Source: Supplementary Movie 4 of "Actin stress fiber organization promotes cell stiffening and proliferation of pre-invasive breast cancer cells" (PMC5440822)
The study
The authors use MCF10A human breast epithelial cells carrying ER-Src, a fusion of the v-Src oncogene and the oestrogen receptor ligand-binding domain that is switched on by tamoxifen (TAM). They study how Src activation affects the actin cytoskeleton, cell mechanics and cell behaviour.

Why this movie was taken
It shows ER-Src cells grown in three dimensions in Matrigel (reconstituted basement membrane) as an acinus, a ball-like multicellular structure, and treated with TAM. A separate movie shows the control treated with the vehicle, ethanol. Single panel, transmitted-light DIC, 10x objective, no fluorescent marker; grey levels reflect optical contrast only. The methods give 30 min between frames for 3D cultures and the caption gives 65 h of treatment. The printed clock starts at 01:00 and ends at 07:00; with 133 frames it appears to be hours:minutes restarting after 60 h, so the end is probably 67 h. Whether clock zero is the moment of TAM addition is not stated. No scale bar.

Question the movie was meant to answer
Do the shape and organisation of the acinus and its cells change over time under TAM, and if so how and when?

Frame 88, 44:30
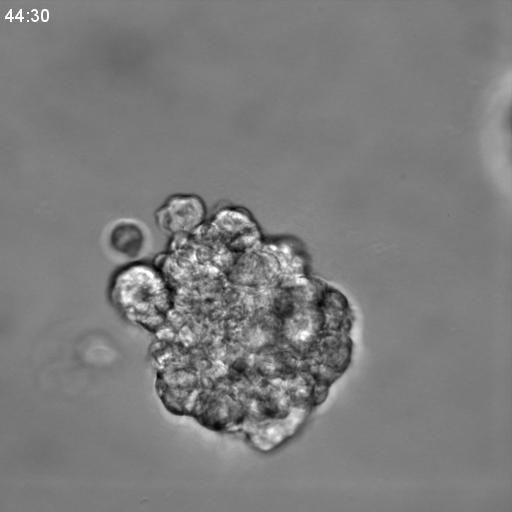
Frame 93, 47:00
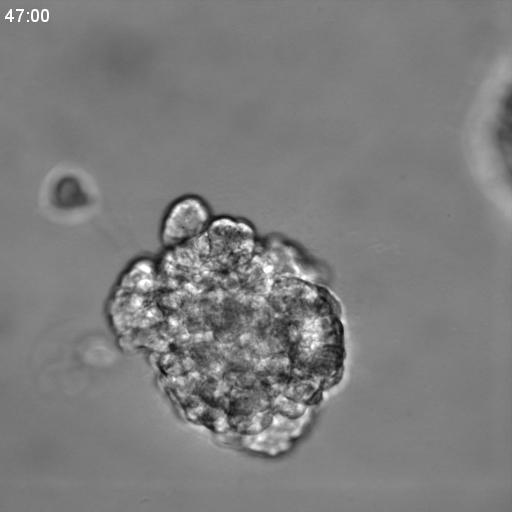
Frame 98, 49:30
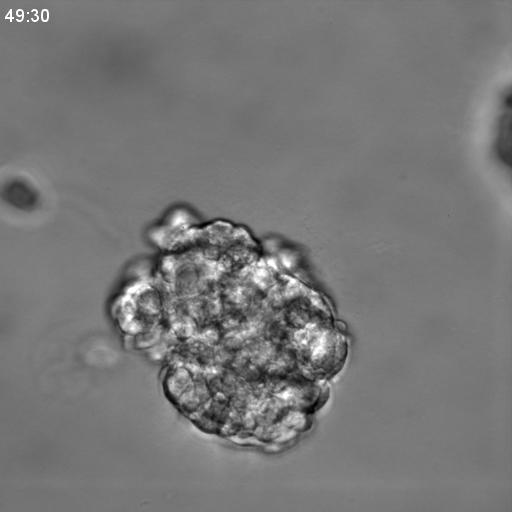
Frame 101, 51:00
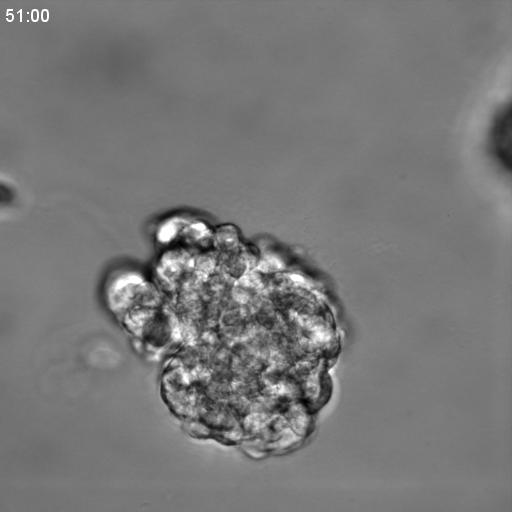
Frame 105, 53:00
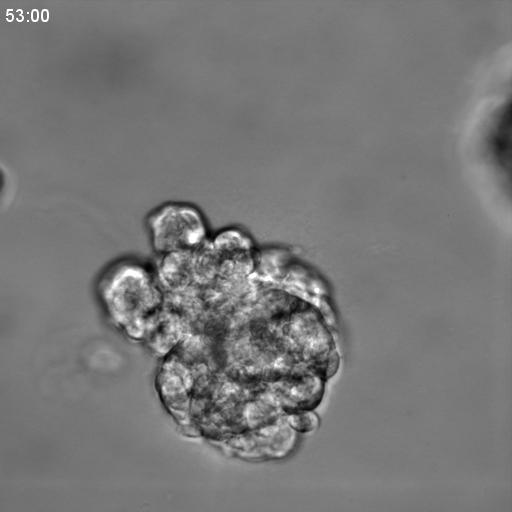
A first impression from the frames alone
Second escapee appears to follow the first one's route and takes a similar wedge shape at nearly the same place. Seen: the first cell is free at 44:30 and by 47:00 is angular and pointed toward the acinus, with a faint line behind it. About 20 h later a second dark body leaves the same side. By 07:00 it is wedge-shaped, tapered toward the acinus, at nearly the same place and about the same time after separation. Known: cancer cells can reuse proteolytic microtracks or deposited matrix trails. Inference: the first cell may have left a physical track or opened a weak site in the basement membrane, so that release becomes leader-follower without cell contact. The wedge could also reflect local gel structure. Only two cells are available, and slight field drift affects the position match.

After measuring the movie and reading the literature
Second escaping cell overlaps the first cell's track
In one Src-transformed breast cell cluster, one escaping cell left a lasting two-walled track in the gel, and about 19 hours later one smaller body came out nearby and moved over the same stretch of gel, but this single pair does not show that the track guided it.

What cannot be tested here comes first: depth, other acini and the state of the gel. Only one pair of bodies in one acinus is available, and the control acinus sheds none.

The TAM-treated acinus begins to shed single bodies into Matrigel at about 44 h. The first cell leaves a real track. After background removal it is a pair of lines, absent before the cell leaves and visible from about frame 93. It matches its own template at 0.78-0.96 in frames 98-126, against at most 0.38 in empty gel, and drifts by only 3-4 px. Cell 1's centre runs 2-3 px from its axis, so the cell very probably made it, by digestion or by pushing; the movie cannot say which.

About 19 h later a second body, with about 60% of the area, leaves the polar lobe rather than the mid-flank lobe that released cell 1. It is not cell 1 returning, which is still at the left edge at frame 124. Corrected for drift, it starts 19 px from cell 1's path and stays within 8 px from frame 128 on. So the planar overlap the reader saw is there, and its own refutation test is not met in the plane.

Whether the track guided it is another matter. Rotating the second path about its start gives an equally good fit to cell 1's path in 5.5% of headings, and to the tube axis in 9.9%. A plain straight line from the same start fits as well or better, so the bend gives no support: only the general heading agrees. A 4 px error in drift moves the mean distance from 5.4 to anywhere between 3.2 and 10.7 px. The body enters from the side, its centre sits on the upper wall at frames 131-132, and it goes no faster than cell 1 did, stalling for an hour. Exits are at 142, 124, 38 and 263 degrees, not clustered beyond chance. A bottom body leaves by another cleft with no earlier track visible. The similar wedge rests on the last frame alone.

Guidance by the track and a shared cleft with a chance heading are about equally likely. The source paper reports extrusion and invasion at 45 h only; Figures 1, 2 and 5 and the supplementary pages checked show no tracks. Lasting cell-made channels and track reuse are known. What remains is one clear example of a lasting track, and one unproven hint of reuse.

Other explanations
1. Shared notch plus chance outward heading (about 40%, about equal to guidance). FOR: cell 1 came from the mid-flank lobe and body 2 from the polar lobe, both facing one cleft; a straight line fits path 2 as well; a bottom body also leaves through a cleft into gel with no visible earlier track, at 4.5-8 px per frame. AGAINST: 5.5-9.9% of headings fit as well.
2. Overlap only in projection, at different depths (about 12%). FOR: one plane; halos differ in strength. AGAINST: both dark with a bright ring, so same side of focus.
3. Local gel structure that steers both (about 10%). FOR: would act on both. AGAINST: no line before cell 1, though fine structure would be invisible at 10x.
4. Body 2 is cell 1 returning (under 3%). AGAINST: cell 1 is at the left edge at frames 123-124, body 2 is at the acinus at 125-126 and about 40% smaller.
5. Body 2 is passively shed debris or a dying cell; can coexist with any of the above. FOR: small, mostly round. AGAINST: travels over 60 px and changes shape.

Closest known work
Nearest, opened: PMC12716403. Same: breast cells, including MCF-10A, make channels in matrix with leader and follower cells, and it credits earlier work with track reuse. Differs: collagen, multicellular strands, MCF-10A channels filled with cells.
Opened: PMC6175826. Same: single cells leave lasting channels in plastic basement-membrane-ligand gels. Differs: MDA-MB-231; reuse by a second cell not in the passages read.
Listing only: PMC5660204, PMC9498339, PMC3944432, PMC10980809. A study of MDA-MB-231 leading MCF10A cells is recalled only and was not found.
What is left as new: one visible lasting track behind a Src-transformed MCF10A cell in Matrigel, with one later body overlapping it after about 19 h; guidance would be new only if shown.

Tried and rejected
Registration on the blurred body failed; template matching on the tube replaced it. Fixed-pattern origin of the trail rejected. Cell 1 returning rejected. Exit clustering not supported. Matching wedge not supported. Faster travel in the tube not found. Following the bend not supported: a straight line fits as well. My first draft counted the bend as evidence; withdrawn. Depth from halos inconclusive. Automatic bead tracking unreliable, not used.

